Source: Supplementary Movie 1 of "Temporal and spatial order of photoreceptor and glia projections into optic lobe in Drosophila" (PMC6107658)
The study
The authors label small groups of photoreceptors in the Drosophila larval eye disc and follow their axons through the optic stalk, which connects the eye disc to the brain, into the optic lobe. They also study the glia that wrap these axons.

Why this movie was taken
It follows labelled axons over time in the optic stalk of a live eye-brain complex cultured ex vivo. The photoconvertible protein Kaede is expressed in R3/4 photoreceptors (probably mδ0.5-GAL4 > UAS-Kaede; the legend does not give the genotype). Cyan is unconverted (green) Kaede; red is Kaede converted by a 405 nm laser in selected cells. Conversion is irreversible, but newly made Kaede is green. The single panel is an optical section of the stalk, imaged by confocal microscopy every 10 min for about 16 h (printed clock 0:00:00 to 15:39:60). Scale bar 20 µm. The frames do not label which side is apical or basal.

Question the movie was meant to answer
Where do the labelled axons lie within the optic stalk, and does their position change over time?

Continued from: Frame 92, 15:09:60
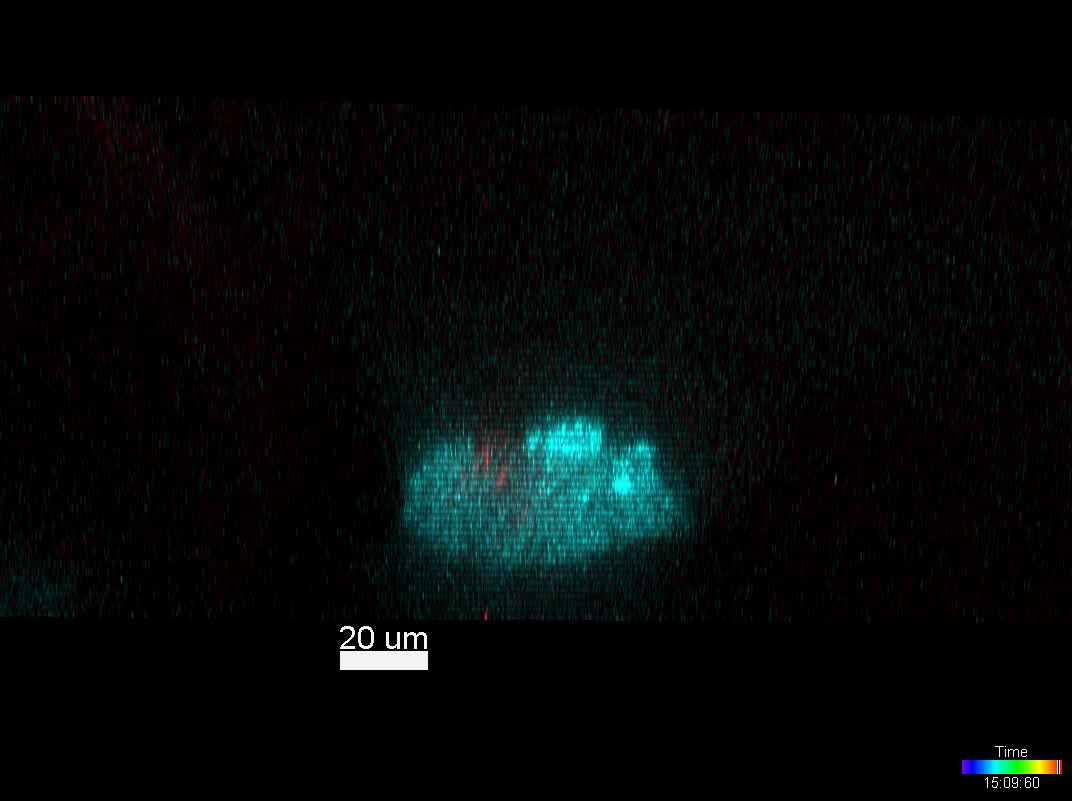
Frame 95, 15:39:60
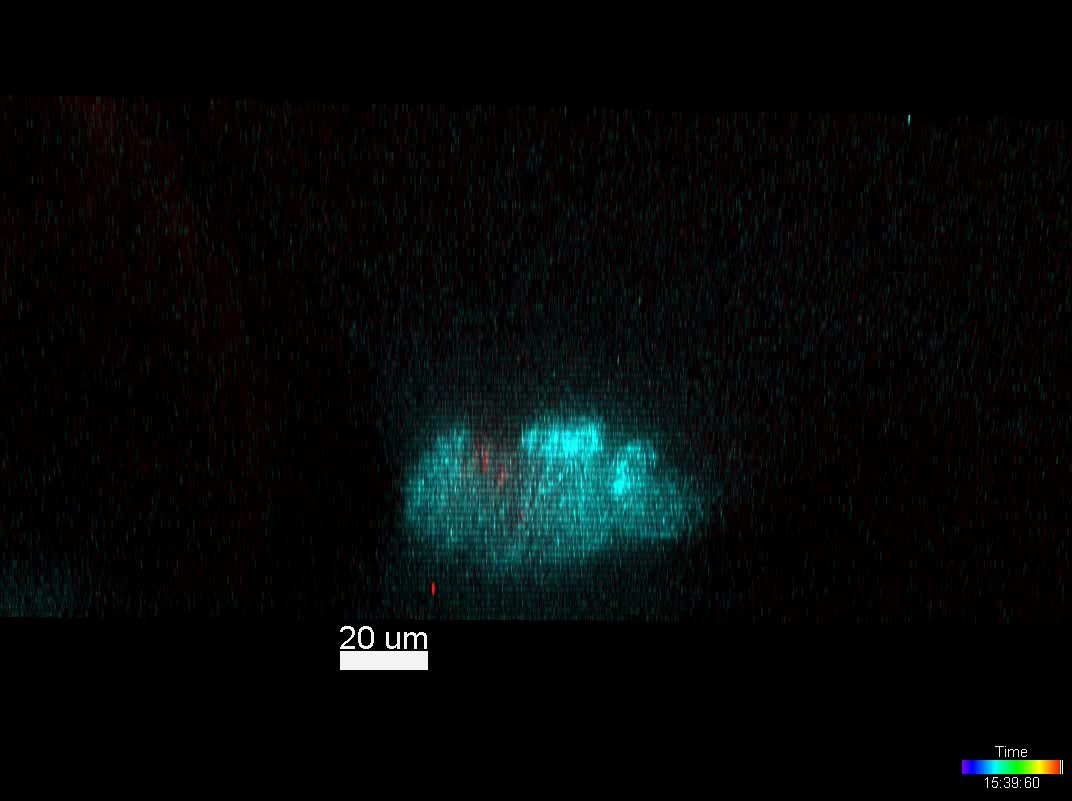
The converted R3/4 axons end the recording in the same half of the stalk and near the same broad face. Over this last half hour their two main bundles stay about 4 µm apart sideways and keep their order, with the faint deeper bundle still extending the oblique row. Over nearly 16 hours, however, the cohort's place within the section has changed. The outer bundle lies about 5 µm farther from the nearest edge than at the start, the faintest outer trace about 7 µm, and the inner bundle less than 2 µm. Beneath the inner bundle, the stalk has deepened from about 15 to 21 µm, while that bundle remains 8-9 µm below the near face. The cohort therefore sits relatively closer to that face. R3/4 axons added on the edge and deep sides would explain this, with adhesion and probably glia keeping established fascicles in order, but a slowly tilting or sliding section could contribute.

Repacking continues on the far flank. From 15:29 the compact spot of unconverted Kaede elongates along the stalk's depth, and the flank tip extends about 2-3 µm, leaving a step beside it. Axons may be spreading within a fascicle, though a tilted section could contribute.

The cohort now lies beside a Kaede-poor recess, which unlabelled axons or glia could fill.

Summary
Photoreceptor axons reach the brain through the optic stalk as fascicles, probably held in order by adhesion and glial wrapping. Converted Kaede marks one existing R3/4 cohort; unconverted Kaede reports other R3/4 axons and fresh protein. At 0:00 the cohort forms two main bundles about 7 µm apart, with fainter traces on either side, near one broad face in one half of the stalk. The main bundles loosen to about 8-9 µm by 4:00, draw together by 5:50, loosen slightly by 7:50, and tighten to about 4 µm by 9:50. They then hold that spacing and order to 15:40. Both Kaede forms dim together around 3:00-4:40; converted Kaede recovers only partly, falls again in the inner bundle by about 9:20, then stays roughly steady.

Their surroundings change more. From 6:50, R3/4 axons beyond the cohort form a lobe that bulges, flattens by 9:50, re-forms and fuses into a sharp-edged block by 13:10. A second compact bundle condenses by 15:10 beyond a Kaede-poor cleft. The stalk also deepens beneath the cohort. Unconverted Kaede strengthens overall, fitting continued synthesis, added axons or both. The far edge repeatedly retracts and extends, so some apparent repacking could reflect tilting or a shifted section.

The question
The labelled axons lie in one half of the stalk, beneath one broad face, as an oblique row of bundles. They keep their order and side from 0:00 to 15:39, but their place in the section changes gradually. The outer bundle ends about 5 µm farther from the near edge, and the faintest outer trace about 7 µm, while the inner bundle moves less than 2 µm. The inner bundle stays 8-9 µm from the near face, but the stalk beneath it deepens from about 15 to 21 µm. It thus goes from nearly two-fifths to under a third of the way down. The movie's legend describes a gradual basal-to-apical shift. That fits if the near face is apical, but the frames do not label it, and here the shift comes mainly from unconverted Kaede appearing on the deep side. The movie answers clearly that this cohort does not cross the stalk. It answers only partly whether axons move actively, are displaced by newcomers, or are seen in a changing section.

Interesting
1. Unconverted Kaede builds up on the near-edge and deep sides of the cohort, leaving it relatively closer to the near face (0:00, 7:49, 15:39). Younger axons joining there could displace it. I am fairly confident of the relative shift, less of its cause, because the section may tilt and depth is blurred. Converting all Kaede at about 6 h would make later-arriving axons carry only unconverted protein, although fresh protein would also enter old axons; sparse membrane labelling would follow individual fascicles.

2. R3/4 axons on the far side condense into sharply bounded bundles (13:09, 15:39), beside a Kaede-poor recess at the cohort. This could be fascicle sorting, arrival of younger axons, or glia and unlabelled axons filling the gaps. I am moderately confident of the change. A glial membrane marker with a label for all photoreceptor axons would separate these.

3. The main bundles loosen and tighten by a few micrometres, and the far edge moves in and out. Glial movement or stalk tension could drive this, but confidence is low. Full volumes with fiducial markers would test for tilt; glial ablation or myosin inhibition would test the cause.

